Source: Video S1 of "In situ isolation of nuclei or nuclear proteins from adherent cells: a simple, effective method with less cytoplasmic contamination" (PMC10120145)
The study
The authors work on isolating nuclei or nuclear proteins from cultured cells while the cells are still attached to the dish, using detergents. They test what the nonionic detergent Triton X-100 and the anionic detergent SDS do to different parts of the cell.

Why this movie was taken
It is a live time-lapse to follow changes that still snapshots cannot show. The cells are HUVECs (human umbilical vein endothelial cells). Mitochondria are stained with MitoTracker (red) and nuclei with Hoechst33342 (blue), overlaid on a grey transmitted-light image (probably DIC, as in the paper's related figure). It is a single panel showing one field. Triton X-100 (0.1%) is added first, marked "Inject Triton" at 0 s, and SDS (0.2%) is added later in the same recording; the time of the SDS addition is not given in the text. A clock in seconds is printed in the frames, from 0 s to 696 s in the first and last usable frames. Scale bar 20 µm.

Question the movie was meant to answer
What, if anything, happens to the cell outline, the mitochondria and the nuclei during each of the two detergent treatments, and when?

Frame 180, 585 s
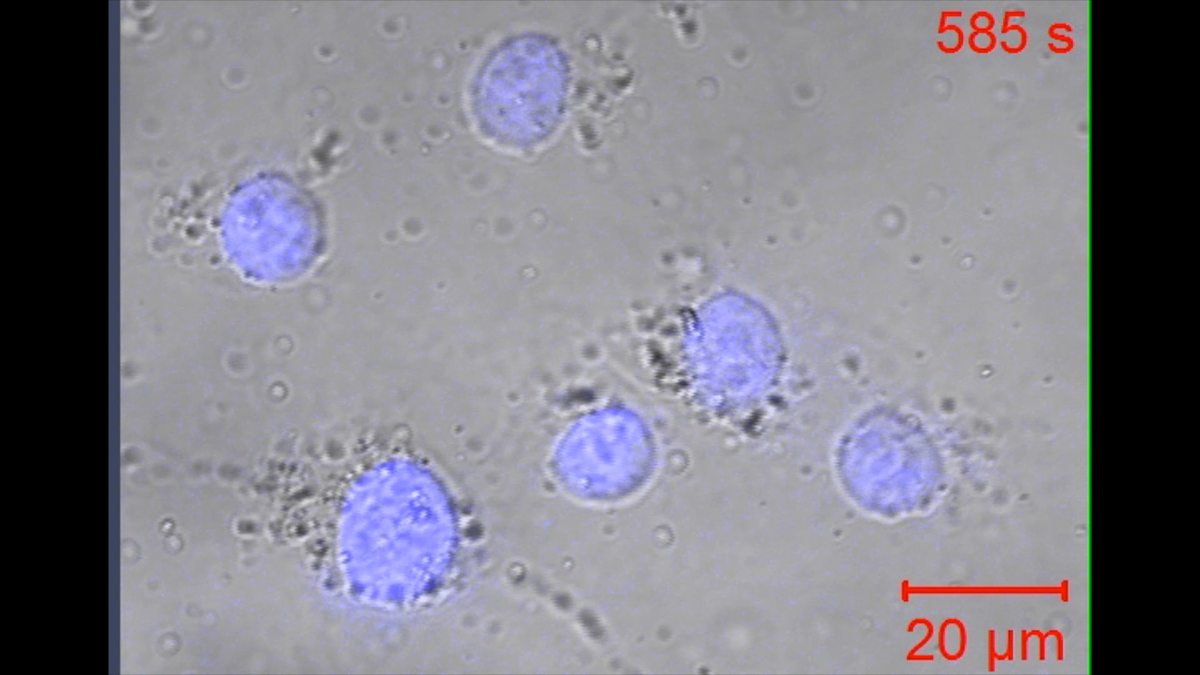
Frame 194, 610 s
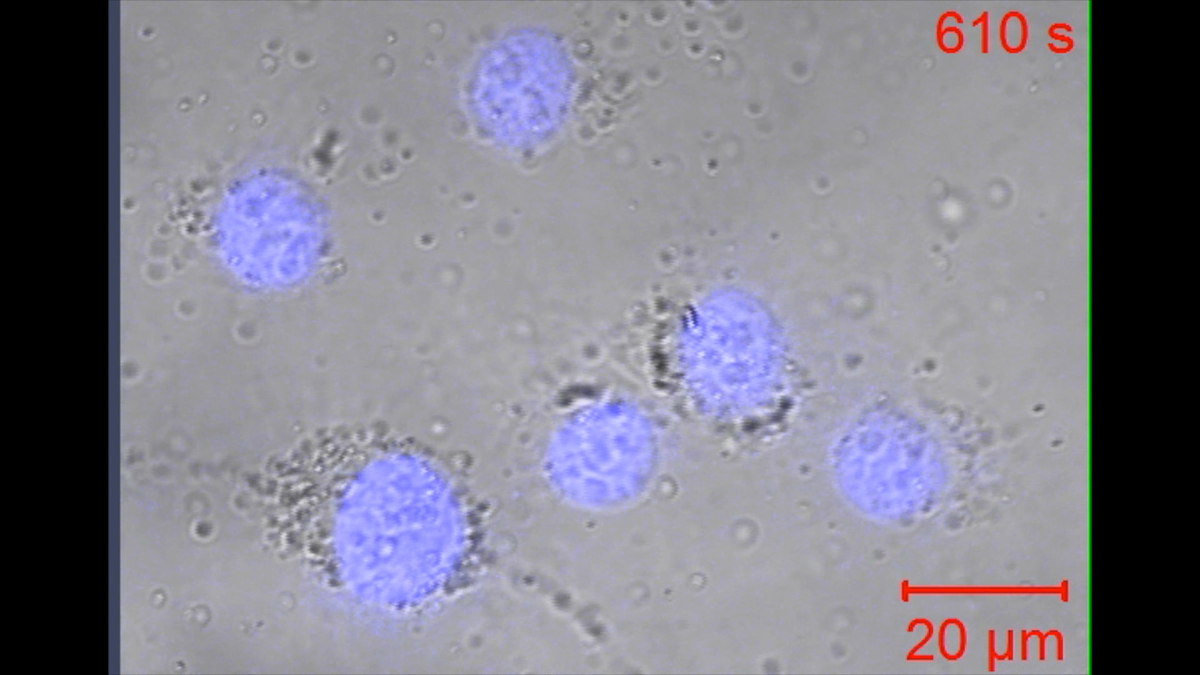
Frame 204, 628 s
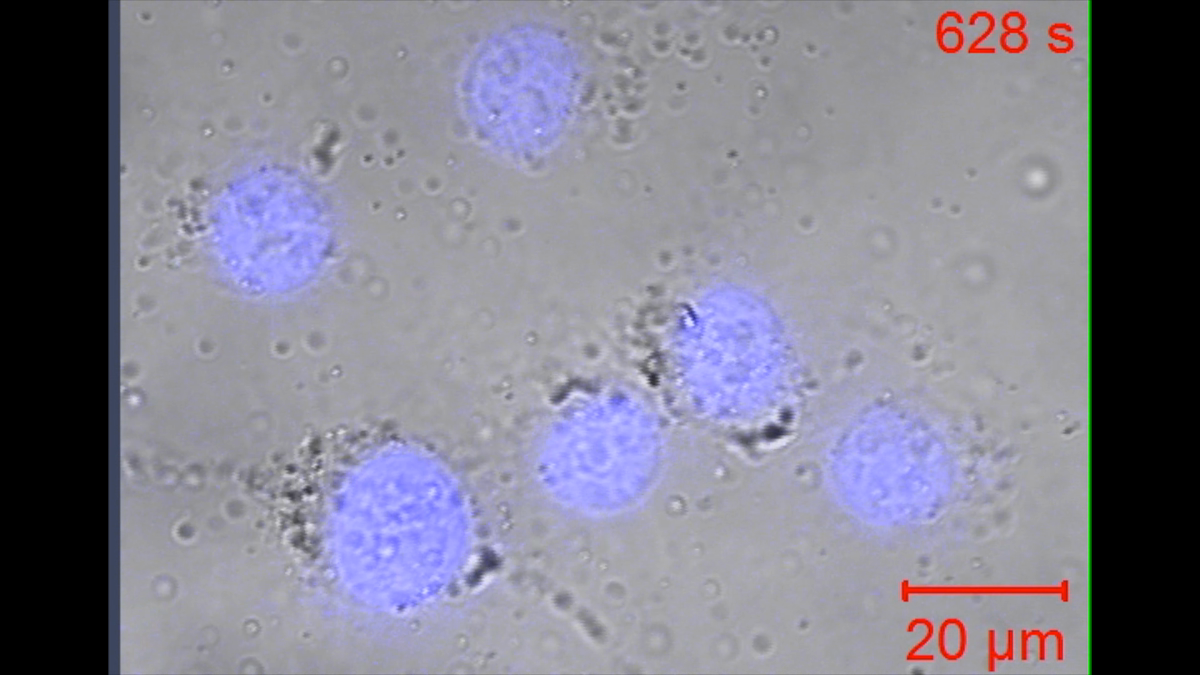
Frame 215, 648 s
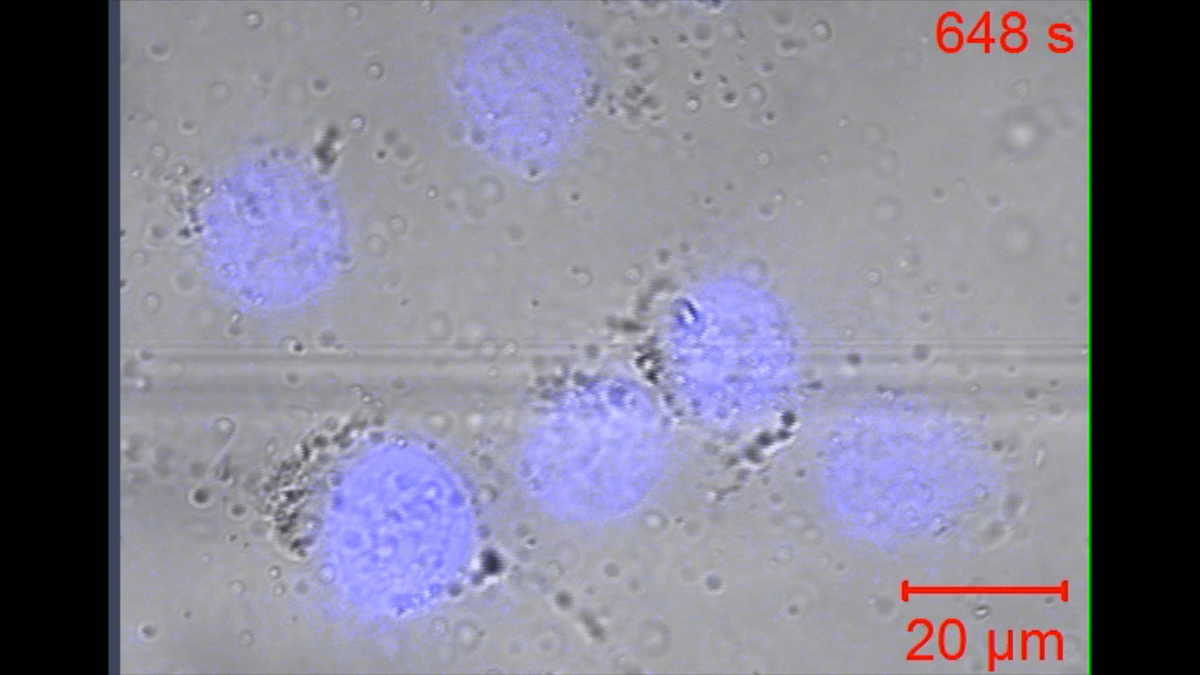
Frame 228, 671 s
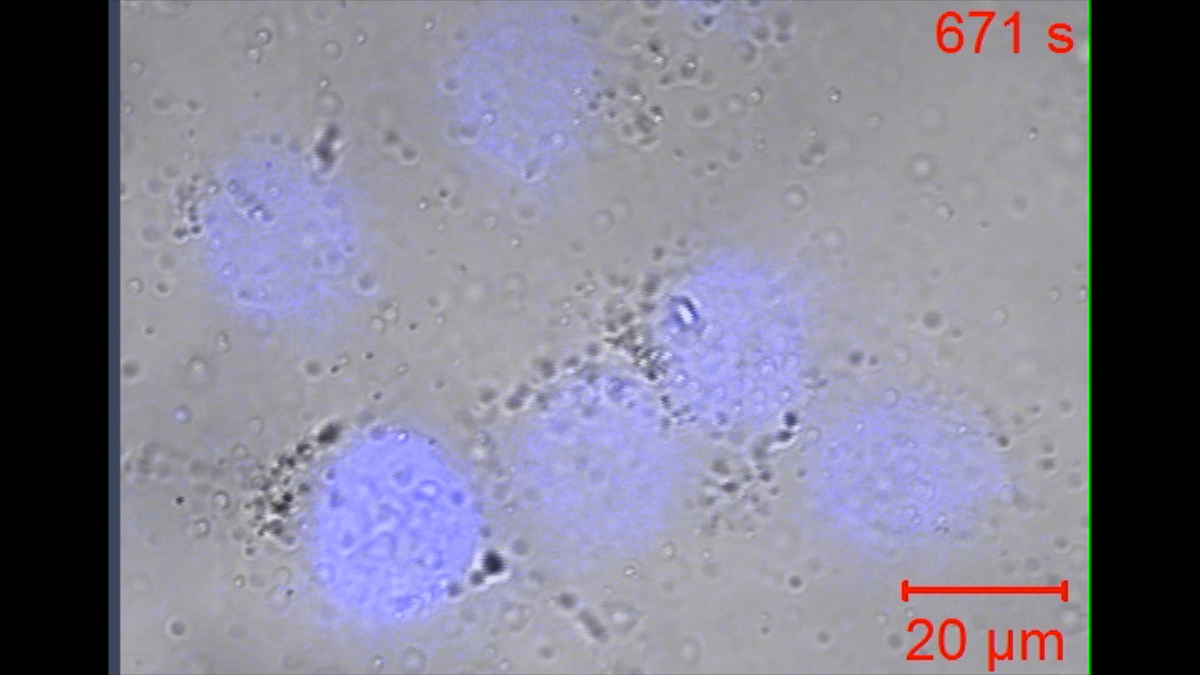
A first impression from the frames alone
Nuclei turn optically smooth in SDS, then gain a new coarse texture of rounded bodies while swelling. Seen: native texture is largely gone by 585-596 s, leaving nearly featureless nuclei. By 608-621 s a different pattern of rounded bodies and winding ridges appears, and in the largest nucleus it coarsens and persists to 648-671 s before becoming finer. A nucleus that simply lost its protein would be expected to smooth out and stay smooth. Inference: SDS may first disperse the old compartments, after which protein-SDS complexes, DNA gel and fluid could demix, or folds and pockets could form in a yielding shell. Small focus changes could add to the effect, but nearby granules stay fairly sharp. The notes describe the loss and the network separately, but do not treat the smooth state and second texture as one non-monotonic event.

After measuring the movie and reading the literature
SDS swaps one nuclear texture for another
When SDS reaches Triton-stripped endothelial cell nuclei, their original bright-field pattern fades within about half a minute while a fainter, mostly different pattern takes its place as the nucleus begins to swell, and then that fades too; whether it is newly formed or only newly in view is untested.

No focal stack, second movie or marker exists here, so cause cannot be settled. The claim rests on six nuclei in one field.

Triton leaves these endothelial nuclei with a stable pattern in transmitted light: a nucleolus, bright and dark bodies, a sharp rim. Over about 115 s before SDS each nucleus still correlates 0.79-0.93 with itself. The first reader saw this pattern vanish in SDS and a second, coarser one appear.

I read red and green, since Hoechst clips blue. Contrast collapses in 6 of 6 nuclei to about 40-60% of its start, near 583-593 s. None becomes featureless. A small recovery follows: 5 of 6 nuclei by standard deviation, where E gains only 3%, and 6 of 6 by a robust measure, where D gains only 6%. No comparable rise occurred in the pre-SDS window tested.

What follows is largely not the old pattern returning. In 6 of 6 nuclei the old component decays to almost nothing while another rises to 7-10 grey levels and then weakens. Frame-to-frame similarity dips and recovers, so the second pattern is coherent, not noise; in the largest nucleus the dip is shallow. The two overlap: a crossfade, not erasure and rewriting. Templates favour a rise by construction, and much intermediate variance is unexplained.

The new bodies are not coarser and do not coarsen, which removes the main support for demixing. The pattern stretches with the boundary in four nuclei to frame 207; it lags in A and C, and by frame 210 the match fails in B and is poor in D.

Focus is the serious rival. Against it, collapse precedes swelling, a fixed fibre stays sharp through it, and debris beside nucleus C keeps its appearance to frame 200. For it, that patch changes after 200, another debris patch fades, and in C and D the later pattern slightly exceeds chance similarity to pre-SDS frames. Nuclei presumably rise as they swell, so hidden structure may have entered view.

I favour, at about even odds, SDS stripping protein and leaving an uneven DNA gel. That is inference. The authors report expansion and outward-spreading particles only; Fig. 4a shows undiscussed Hoechst holes. The nearest paper opened, PMC8933507, shows a pattern fading in low-salt swelling and returning. What remains new is replacement of the pattern in SDS: a modest, unreplicated intermediate in ordinary lysis.

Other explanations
1. A different slice enters the fixed focal plane as nuclei swell and rise (about 28%). FOR: the new pattern grows with swelling; single plane; a patch of debris at nucleus C falls from correlation 0.83 at frame 200 to 0.59 at 204; a debris patch at upper left falls from contrast 11.1 to 5.2 and correlation 0.44 by frame 193, through dissolution, movement or focus. AGAINST: the collapse precedes swelling; a fixed fibre keeps contrast 10.2 to 10.3 through frame 183, then 8.2-9.8 to frame 200 with correlation 0.83-0.88; the patch at C holds 0.83-0.89 from frame 172 to 200, through the whole crossfade. The frame-197 pattern stays within the mismatched-nucleus null against earlier frames in A, B, E, F, but exceeds the null maximum in C (0.34 vs 0.31) and D (0.46 vs 0.37). So in C and D part of it may have been present before SDS. Vertical motion inside the nuclei is not excluded.
2. Surface effects, granules or envelope folds (about 13%). FOR: granules over A, C and F and stretch lag in A and C. AGAINST: MAD also rebounds; extended ridges in B, D, E scale with the boundary to frame 207. Folds would scale too and remain possible.
3. Demixing of protein-SDS complexes from DNA gel (about 7%). FOR: rounded bodies, rebound. AGAINST: no growth of length scale, no fusion measured, no composition data.
4. Display artefact alone (about 2%): clipping exaggerates the blank look, but the effect is in red and green.

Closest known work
Nearest opened: PMC8933507 (passages). Isolated nuclei swollen by EDTA/low salt: a photoconverted histone pattern becomes barely visible on expansion and returns on recontraction. Same: a nuclear pattern fades during swelling. Differs: no SDS, and structure is retained. LEFT AS NEW: in SDS the transmitted-light pattern fades before swelling and is replaced by a different transient one.
PMC10120145 (source, opened): same movie; boundary expansion and particles spreading, no replacement.
PMC6138659 (passages): entropic, self-similar chromatin swelling in NETosis; different trigger, and no second texture in the passages read.
PMC8488379 (passages): SDS/Triton releases histones and other proteins from fixed nuclei; no time-lapse texture in the passages read.
PMC3977816 (passages): CARS imaging of lysis at 0.01% SDS; nuclear texture not found in the passages read.
PMC2762040 (passages): nuclear compartments depend on ions and crowding; no SDS in the passages read.
Ten searches returned no title or opening reporting a second texture in SDS-treated nuclei. Older nuclear-gel work outside open PMC could not be searched, so absence is weak evidence.

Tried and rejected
First ROIs were misplaced (montage and file coordinates differ), so a check's per-nucleus and background curves are discarded; Hoechst segmentation replaced them. Contrast inversion of the old pattern: negative correlations mostly near null, reaching -0.40 in B (frame 176) and D against null minima of -0.29 and -0.37, so no clear inversion. Global defocus: not seen in the fixed fibre during collapse. Debris patch left of A: already uncorrelated by frame 176, unusable as a focus control. Coarsening: not found. Hoechst-versus-texture correlation: uninformative. The end-template bias of a check was partly met with a later template and a lagged correlation, not removed.

